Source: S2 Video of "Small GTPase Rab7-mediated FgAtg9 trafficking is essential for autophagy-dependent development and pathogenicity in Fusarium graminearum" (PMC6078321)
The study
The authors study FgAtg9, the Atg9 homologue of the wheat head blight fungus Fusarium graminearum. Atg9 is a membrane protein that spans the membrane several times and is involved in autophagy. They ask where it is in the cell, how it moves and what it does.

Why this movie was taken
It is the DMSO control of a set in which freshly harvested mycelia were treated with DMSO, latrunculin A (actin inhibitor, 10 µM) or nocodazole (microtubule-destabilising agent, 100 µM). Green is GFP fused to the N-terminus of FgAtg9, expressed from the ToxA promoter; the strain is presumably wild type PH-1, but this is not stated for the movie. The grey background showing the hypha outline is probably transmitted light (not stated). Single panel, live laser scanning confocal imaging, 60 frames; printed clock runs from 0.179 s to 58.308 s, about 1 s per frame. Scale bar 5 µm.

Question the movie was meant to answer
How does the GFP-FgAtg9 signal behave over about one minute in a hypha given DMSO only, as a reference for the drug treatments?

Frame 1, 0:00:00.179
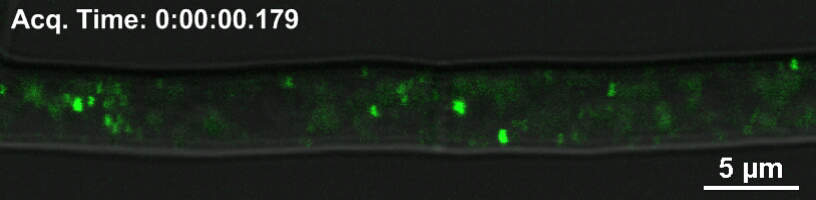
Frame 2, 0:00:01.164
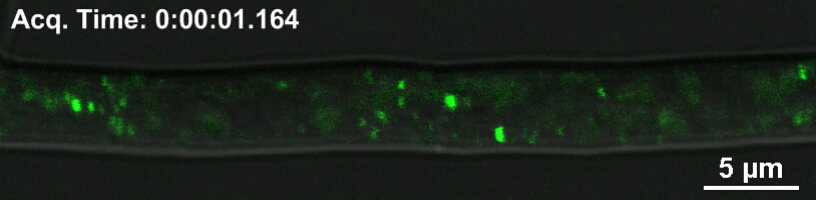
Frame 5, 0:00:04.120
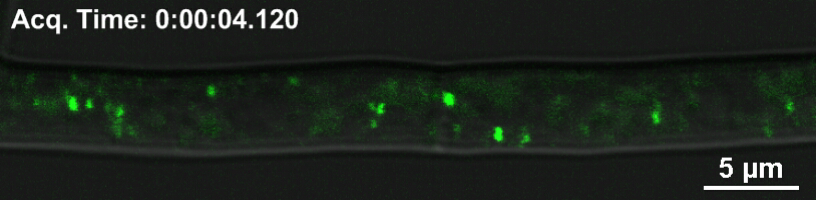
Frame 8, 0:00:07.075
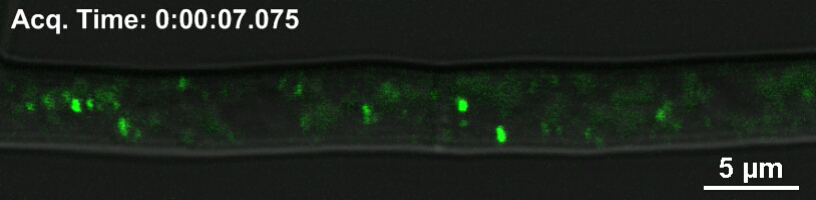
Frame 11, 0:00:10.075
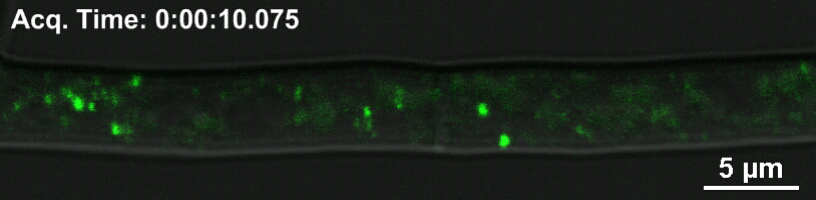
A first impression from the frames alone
A heavily loaded FgAtg9 punctum occupies the same septum-side spot twice, about 24 s apart. In the frames, the large mid-hypha punctum dwells within about 1 µm of the presumed septum in roughly the first 8 s, moves off and fades by about 12 s. At 35.7 s an equally bright punctum appears within a few tenths of a micrometre of the first one's early position. It stays there, flickering, for about 8 s before fading. The notes treat these as two separate objects. It may be one compartment leaving and returning in depth, or a fixed site near the septum that captures FgAtg9 carriers. Septa of filamentous fungi are known to hold actin, Woronin bodies and, in some species, microtubule-organizing centres, so a docking site is plausible but unproven.

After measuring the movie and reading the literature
A septum-side place twice held a bright spot
In one fungal hypha a bright spot of an autophagy protein sat beside a cross-wall, moved away, and about 25-29 seconds later a mostly dimmer spot appeared within about half a micrometre of that place; it happened once, and nothing yet shows that the cross-wall causes it.

What cannot be tested comes first. There is one optical plane, no septum or organelle marker, and one clear septum each in S2 and S1. A cause for this event is therefore untested.

Atg9 rides on compartments that the authors place mainly at late endosomes and trans-Golgi. The reader saw one beside the septum, then another at the same place.

The core is seen. The hypha does not drift and a septum line lies at x about 441. In frames 2-7 a saturated spot sits 0.4-0.6 µm to its right, then leaves and is last bright 2.2 µm away at 10 s. The site stays empty for about 25-29 s. A spot is there again in frames 36-45. Two details fail. It is nearly as bright in frame 37 only (85%), with a median of 34%, and it slides 0.64 µm across the hypha. Mean positions differ by 0.55 µm.

How unusual is this? My first, loose count gave 29% of sites, but its sites overlapped and flicker counted as leaving. I repeated it with separate sites, real dwells on both sides and nothing in between. The result went against my first view: 1 of 14 bright sites in this hypha, and that one is the septal site. With latrunculin it is 0 of 11, with nocodazole 0 of 10. In S1 it is 3 of 76 for gaps of 20 s or more, all at least 19.8 µm from the septum. S1 is sampled every 2 s and is more crowded, so it is an imperfect comparison. A new spot placed at random would fall within 0.55 µm of a vacated bright place about 4-5% of the time. That is low for one arrival, but many spots arrive in a minute and this case was picked after viewing.

Is the septum favoured? Bright detections within 1 µm of it rank at percentile 0.77 here, 0.75 in S1 and 0.29 in S4. No excess is shown, and a weak one could be missed.

I favour ordinary wandering in and out of the focal plane (about 75%), without deciding whether the same compartment came back. No return path is visible. A punctum crossing from the left is excluded, since it remains on its side in frames 36-38. A septal docking site keeps about 10%, resting on one event.

The paper plots both traces in the DMSO kymograph of S3 Fig without marking the septum and discusses only overall mobility. The nearest true septal tether that I opened concerns Woronin bodies, not Atg9. What is left as new is one uncommented coincidence.

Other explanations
1. Septal docking site: about 10%. FOR: the only strict re-occupied site of 14 in this hypha is 0.7-0.9 µm from the septum; visit 1 nearly still in frames 3-6 (steps 0-0.1 µm). AGAINST: 0 of 3 strict sites with gap of at least 20 s in S1 is near the septum (at R 0.7 one, 2.9 µm away); no septal excess; second occupant drifts 0.64 µm; the edge punctum about 2-3 µm away dwells the whole movie.
2. Non-septal local trap (vacuole contact, actin structure): about 12%. FOR: compartments dwell at many places. AGAINST: untested, no marker.
3. Same compartment returning: included above. FOR: fades before the return; frame 37 area 146 px against 165-187. AGAINST: last bright 2.2 µm away, so it must come back about 2 µm; no continuous faint path; usually one third as bright.
4. Left-hand punctum crosses the pore: rejected, it is still at x about 425-430 in frames 36-38 while visit 2 is present.
5. Drift, repeated frames, bleaching: about 1%. Drift below 0.1 px; all frame differences 3.4-4.1; mean green 12.7 to 10.5. Saturation limits brightness comparison.

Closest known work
PMC6078321 (source, opened): nearest; same puncta and the same two traces in S3 Fig. What is left: that the place is beside a septum, and the measured gap, brightness and offset.
PMC9882315 (opened, passages): Woronin bodies tethered at septa in A. nidulans, moving on early endosomes; real septal tether, different organelle.
PMC8303533 (opened, passages): septum-directed secretion and some t-SNAREs at septa in A. oryzae; not Atg9, not repeated occupation.
PMC4729957 and PMC6687201 (abstracts in search only): yeast Atg9 vesicles tethered by Atg17 or Atg11; not septal.
No paper on Atg9 capture at septa in six searches.

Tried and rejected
Loose grid recurrence (29% of occupied sites with a gap of at least 8 s): rejected as inflated; the strict test gives 1 of 14, which went against my first conclusion that re-occupation is common. At the looser threshold 120, S1 gives 20 of 107 (nearest to the septum 1.6 µm), at R 0.7 22 of 79 (nearest 1.4 µm); S4 1 of 10 at R 0.5. S1 has one frame per 2 s and many more spots, so it is not a matched control. Pore crossing, drift and frozen frames excluded. Low-scale kymograph for a return path: isolated weak patches only.

